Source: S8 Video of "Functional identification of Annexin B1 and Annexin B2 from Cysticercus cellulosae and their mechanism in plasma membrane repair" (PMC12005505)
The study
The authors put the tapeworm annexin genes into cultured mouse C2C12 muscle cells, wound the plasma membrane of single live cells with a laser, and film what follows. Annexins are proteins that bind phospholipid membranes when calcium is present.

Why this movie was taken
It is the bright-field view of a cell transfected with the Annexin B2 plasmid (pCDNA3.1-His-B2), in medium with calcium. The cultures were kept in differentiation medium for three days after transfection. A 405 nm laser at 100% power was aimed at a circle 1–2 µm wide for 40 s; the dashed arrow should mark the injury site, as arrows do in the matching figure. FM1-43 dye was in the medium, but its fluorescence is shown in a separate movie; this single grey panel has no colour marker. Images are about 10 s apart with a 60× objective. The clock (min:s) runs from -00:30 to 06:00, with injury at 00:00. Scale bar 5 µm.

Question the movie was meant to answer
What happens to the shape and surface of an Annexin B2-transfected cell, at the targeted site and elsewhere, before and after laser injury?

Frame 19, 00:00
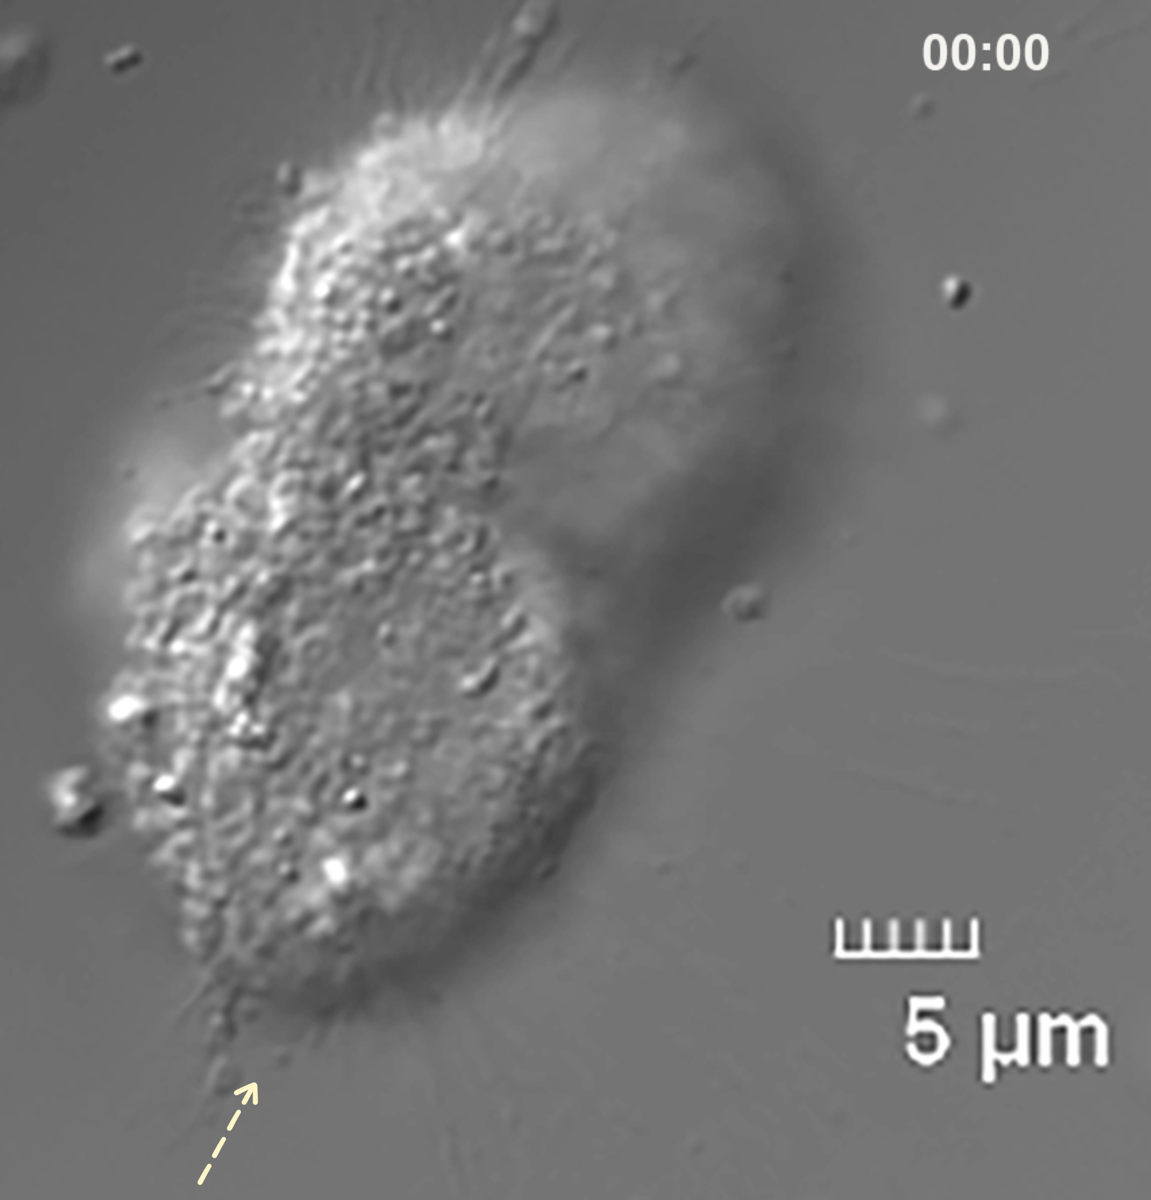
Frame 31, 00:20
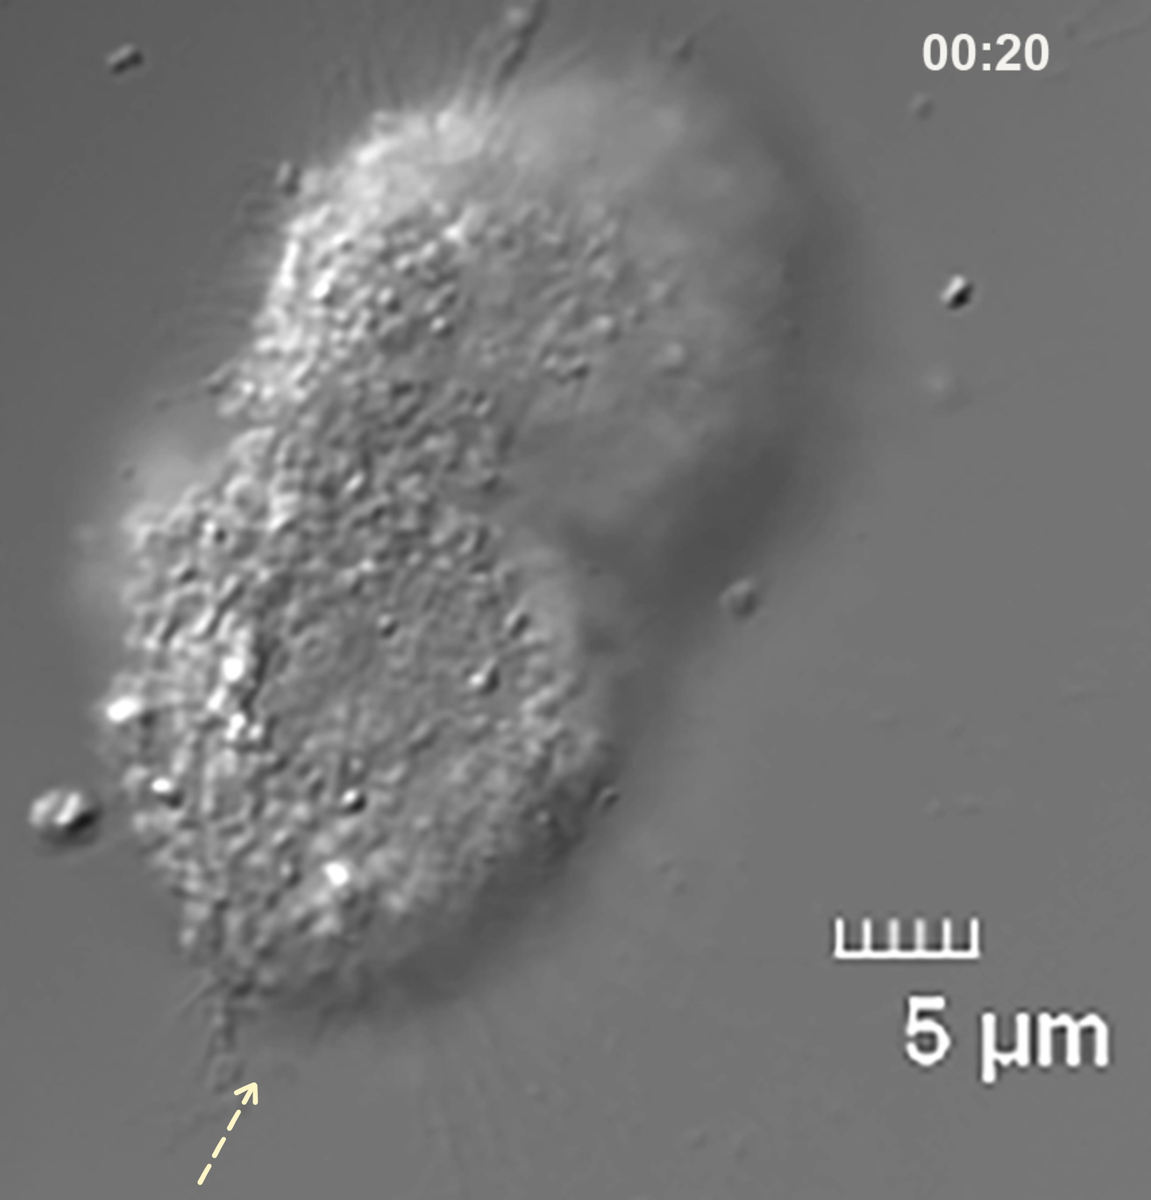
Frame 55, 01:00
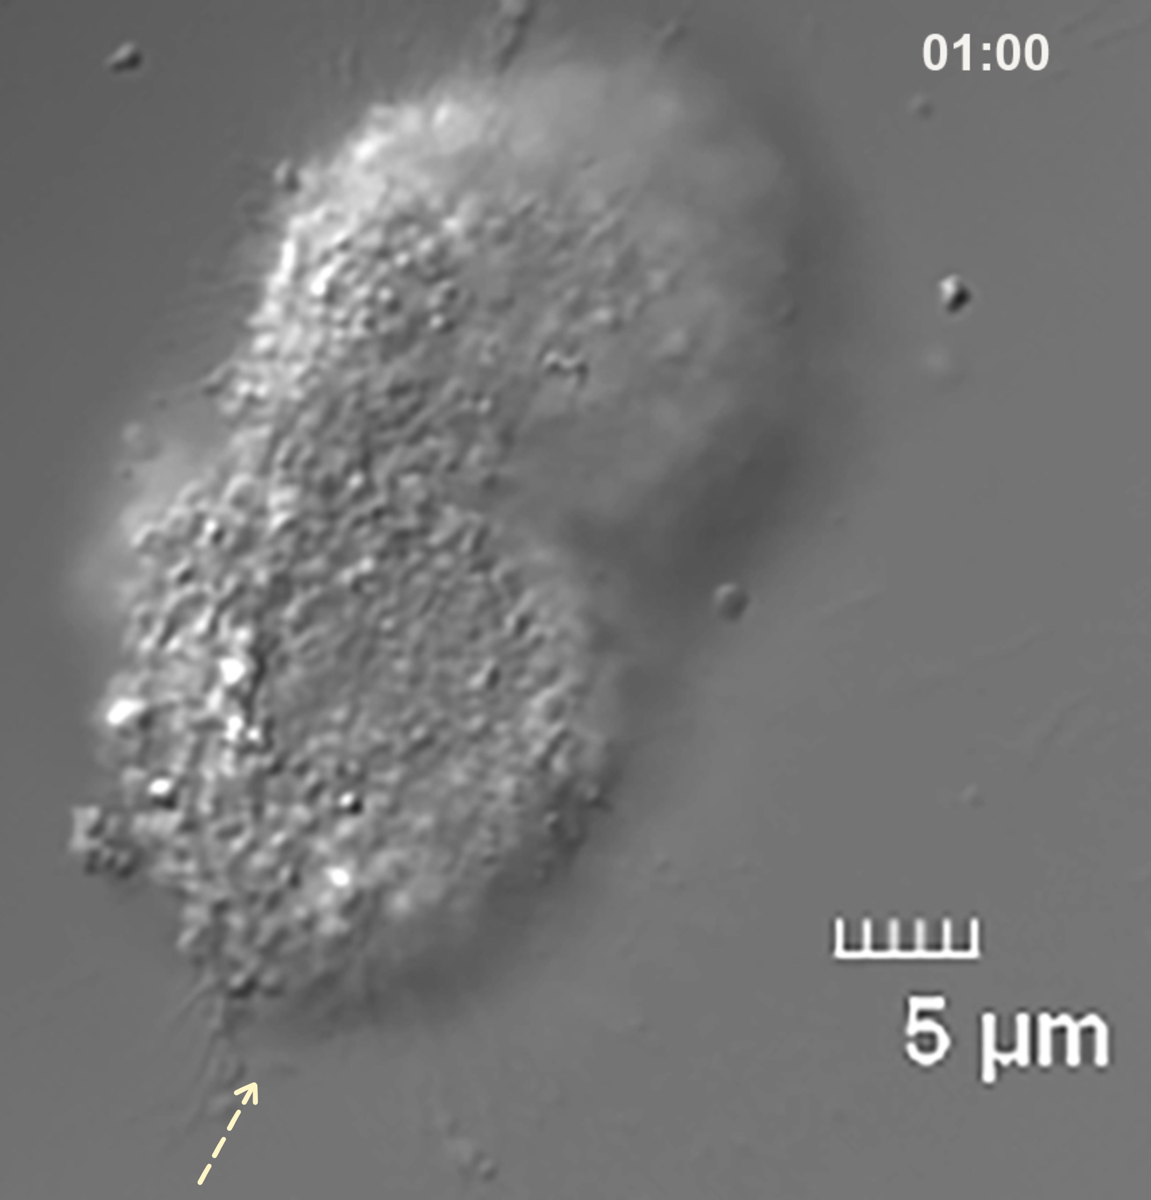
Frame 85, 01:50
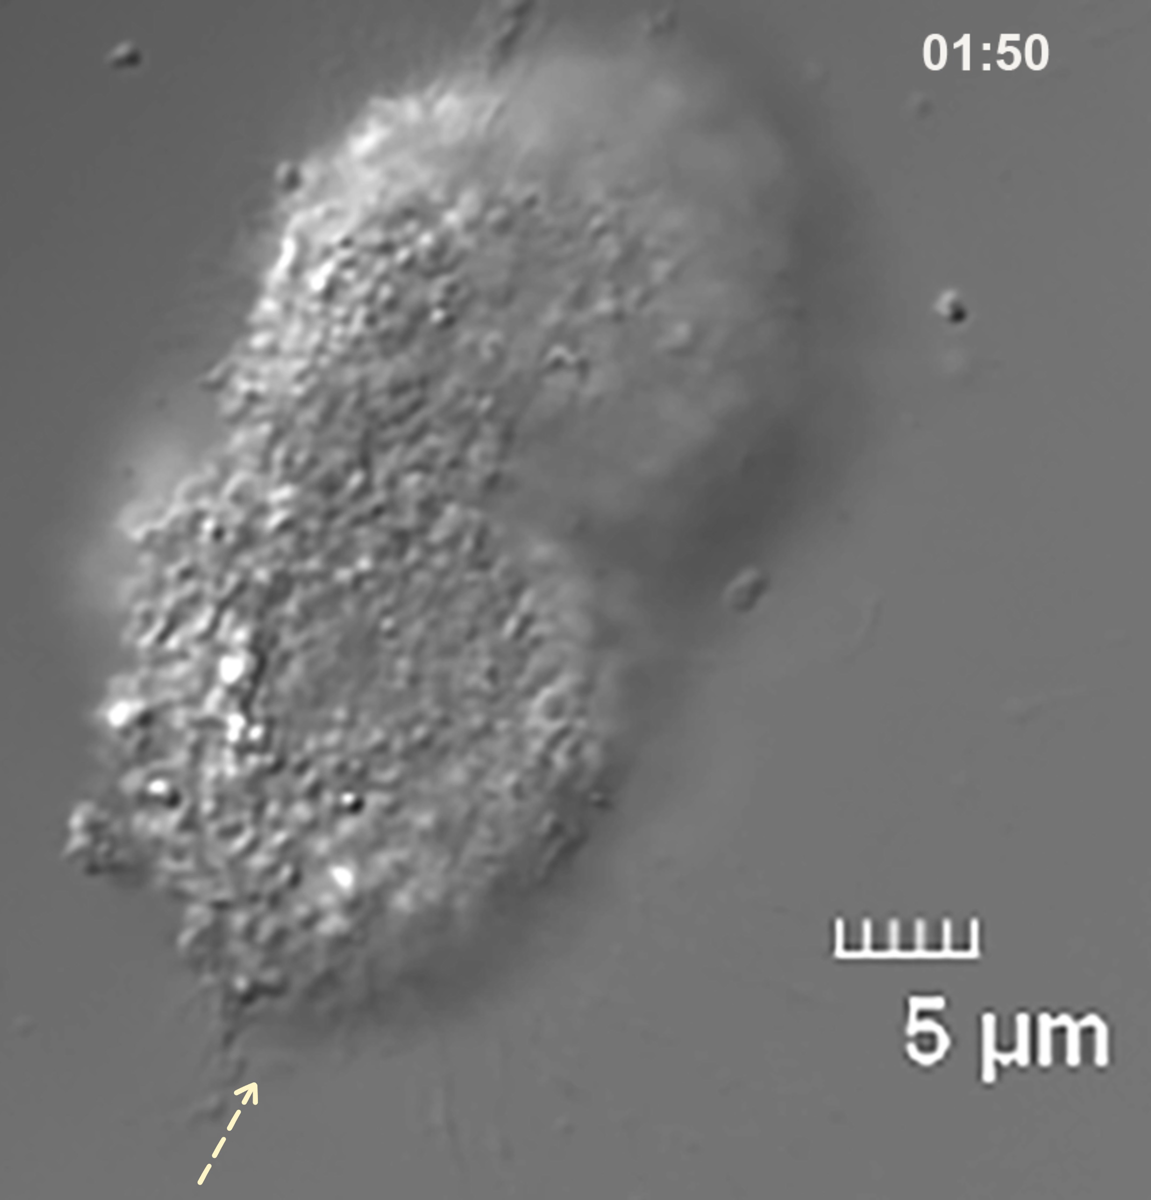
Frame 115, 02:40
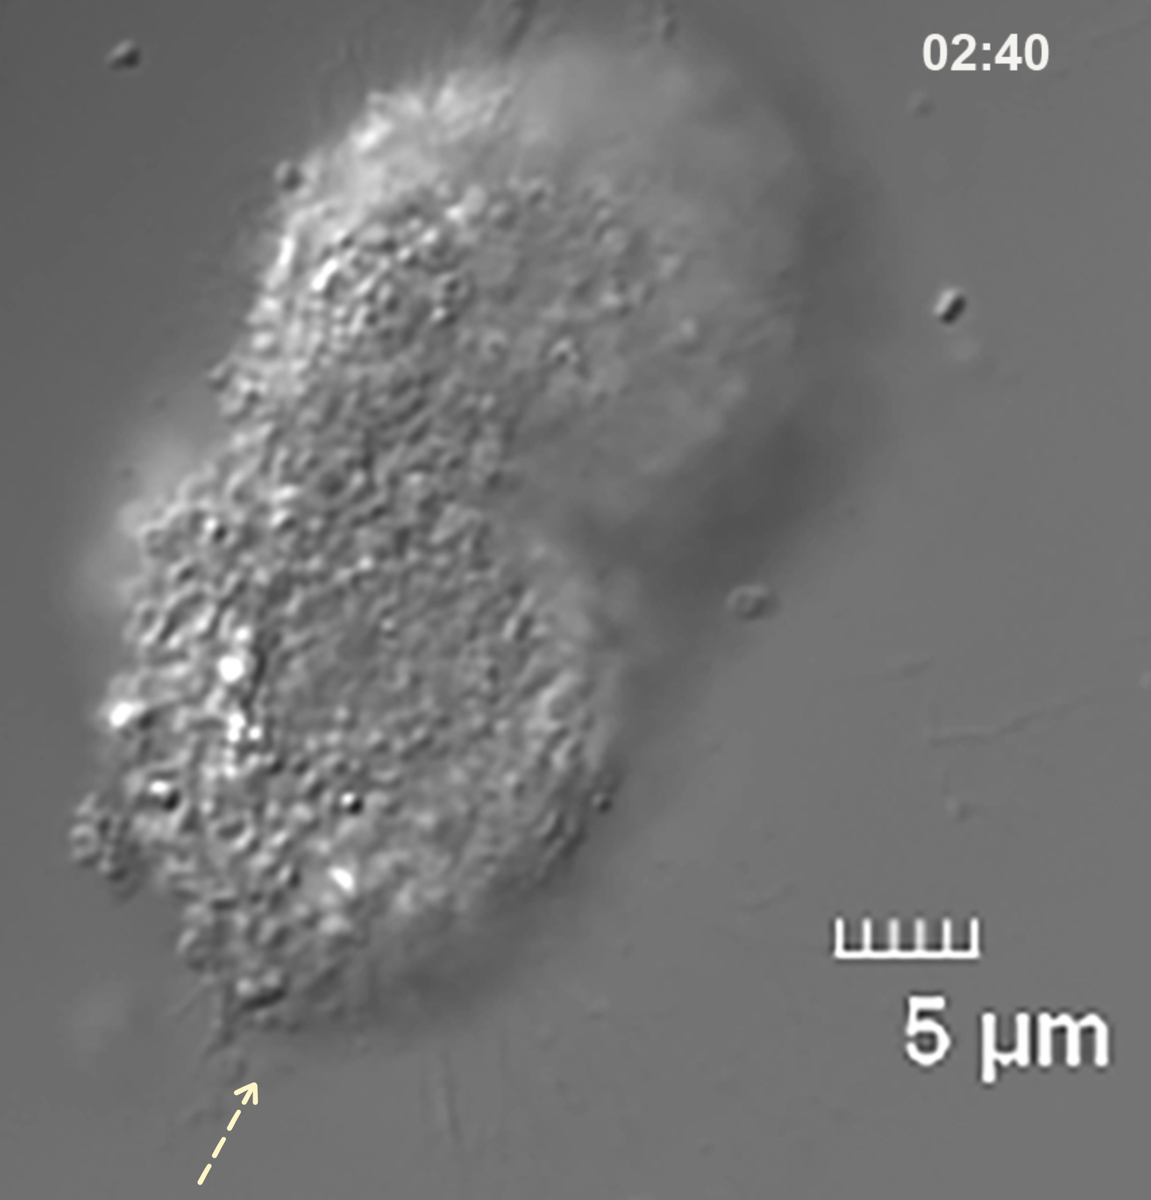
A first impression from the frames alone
The lobe that was not aimed at swells most and longest, while the wounded lobe soon stops. Seen: after 00:00 the soft margin of the untargeted lobe advances to the end of the movie, and sharp granules beneath it are carried away from the waist. The targeted lobe is nearly steady after the first minute, and the waist stays put. Known: water follows ions through a membrane hole, and a cell swells most where its cortex is weakest. Inference: either pressure from the wound is relieved in a shared cytoplasm with a softer far lobe, or a second, apposed cell is swelling in response to its neighbour's injury. The first step spans the unfilmed 40 s irradiation and a likely focus change, but the later slow drift is harder to blame on focus.

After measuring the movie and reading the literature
Far lobe may have been expanding before injury
In one filmed cell pair the half not aimed at by the laser spreads outward for minutes, but it was already spreading at about the same rate in the 20 seconds before injury, so the movie does not show that the wound caused it.

The evidence is one pair of rounded lobes, injured once. No mock-irradiated pair, long baseline or z-stack exists in these files, so neither the cause nor a true volume change can be tested.

What is seen: the laser was aimed at the tip of the lower lobe. From 60 to 360 s the upper lobe's granule field dilates by 0.131; the lower lobe's does not (-0.001), and the waist moves little. The lower margin jumps about 1.2 µm by 30 s and holds. The upper margin advances at 0.70 µm per 100 s until about 190 s and then nearly stops. Total margin advances are closer than the title suggests, 1.7 and 1.4 µm.

The first reader attributed this to the wound. The baseline does not support that. From -30 to -10 s the upper lobe was already dilating at 0.054±0.007 per 100 s, like 0.058 at 60-80 s and 0.061 at 160-180 s; 10 of 11 margin rays moved outward. The lower lobe was not expanding. A continuing change is therefore the simplest reading, at about one half.

Several results weaken my reading. The baseline is three images, and its two halves agree poorly in pattern (r=0.04). The same measure finds baseline dilation in 2 of 3 other movies, 0.0073 in S2 and 0.0055 in S6 against 0.0108 here, so part may be settling at the start of filming. In S6 it fell after injury, while here it persisted. Dilation in the first minute after injury exceeds baseline, although the margin rate does not clearly do so. Substrate sharpness more than doubles across the injury step and both lobes sharpen slowly later, so focus did change; one dish particle wanders about 25 px.

The dye movie bears on one cell or two. FM1-43 marks the lower periphery and an arc along the waist, then falls from 5.29 to 0.28 to 0.01 over about 4 µm. I infer a cell border, which argues against pressure relief through shared cytoplasm. The clipped background hides weak dye.

The slow late dilation appears in 0 of 3 other bright-field movies; S2 instead blebs on untargeted surfaces. The source paper reports dye entry only, and Fig 6B omits the two earliest images. The nearest paper opened, on neighbours of wounded MDCK cells, reports signalling and resealing.

I keep a narrow claim: in this pair, outward drift of the untargeted lobe is real in the image plane, but attributing it to the wound is not supported.

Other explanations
1. A second, apposed cell responding to its neighbour's injury: about 0.18. For: dye border at the waist; raised dilation rate 0-60 s; baseline dilation is seen in other movies too, so it may not predict the later drift. Against: rate equals baseline by 60 s; no direct evidence of a signal.

2. Focus or drift artefact: about 0.17. For: the -10 to 0 s step changes the whole field; sharpness of substrate fibres more than doubles after the step (2.25), so focus did shift, and sharpness of both lobes creeps up to 1.35 and 1.28 by the end; baseline dilation in S2 and S6 may be settling of the stage or focus. The upper lobe is tall and partly defocused. Against: the lower lobe shares the focus change but shows no dilation from 60 to 360 s. The dish references do not give a clean zero: one particle stays within about 5 px, the other wanders about 25 px downward, opposite to the lobe, so it may be loose.

3. Wound pressure relieved in a shared cytoplasm with a soft far lobe: about 0.08. Against: dye stops at the waist, the waist hardly moves, and expansion precedes the wound.

4. Direct 405 nm light damage to the upper lobe: about 0.05. It cannot act before 00:00.

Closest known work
Nearest opened: PMC5769656 (passages). Wounding MDCK cells raises cAMP and calcium and speeds resealing in neighbours. Same: possible effect on an unwounded neighbour. Differs: no shape change in the passages read. Left as new: at most a possible brief acceleration of a neighbour's expansion, in one pair, not established.

PMC13738708 (only the abstract was available): single-cell laser injury sends calcium waves to neighbouring endothelial cells. Differs: calcium, not shape.

PMC6024578 (passages; abstract): colloid-osmotic lysis of permeabilized cells. Same kind as swelling of the wounded lobe; differs: toxin pores.

PMC3758302 (not opened; abstract): separates swelling from blebbing in neurons.

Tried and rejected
Common stage drift as sole cause: lobes move differently. Duplicate frames as data: collapsed to 40. A false 'no dye' reading from the looped last S7 frames, corrected with frame 240. Dye onset against distance: 260-300 s everywhere and limited by clipping, so uninformative. My earlier statement that the prior expansion was specific to this lobe: narrowed after the same baseline measure found dilation in S2 and S6. My earlier statement that a dish particle moves only a few pixels: true of one of the two.

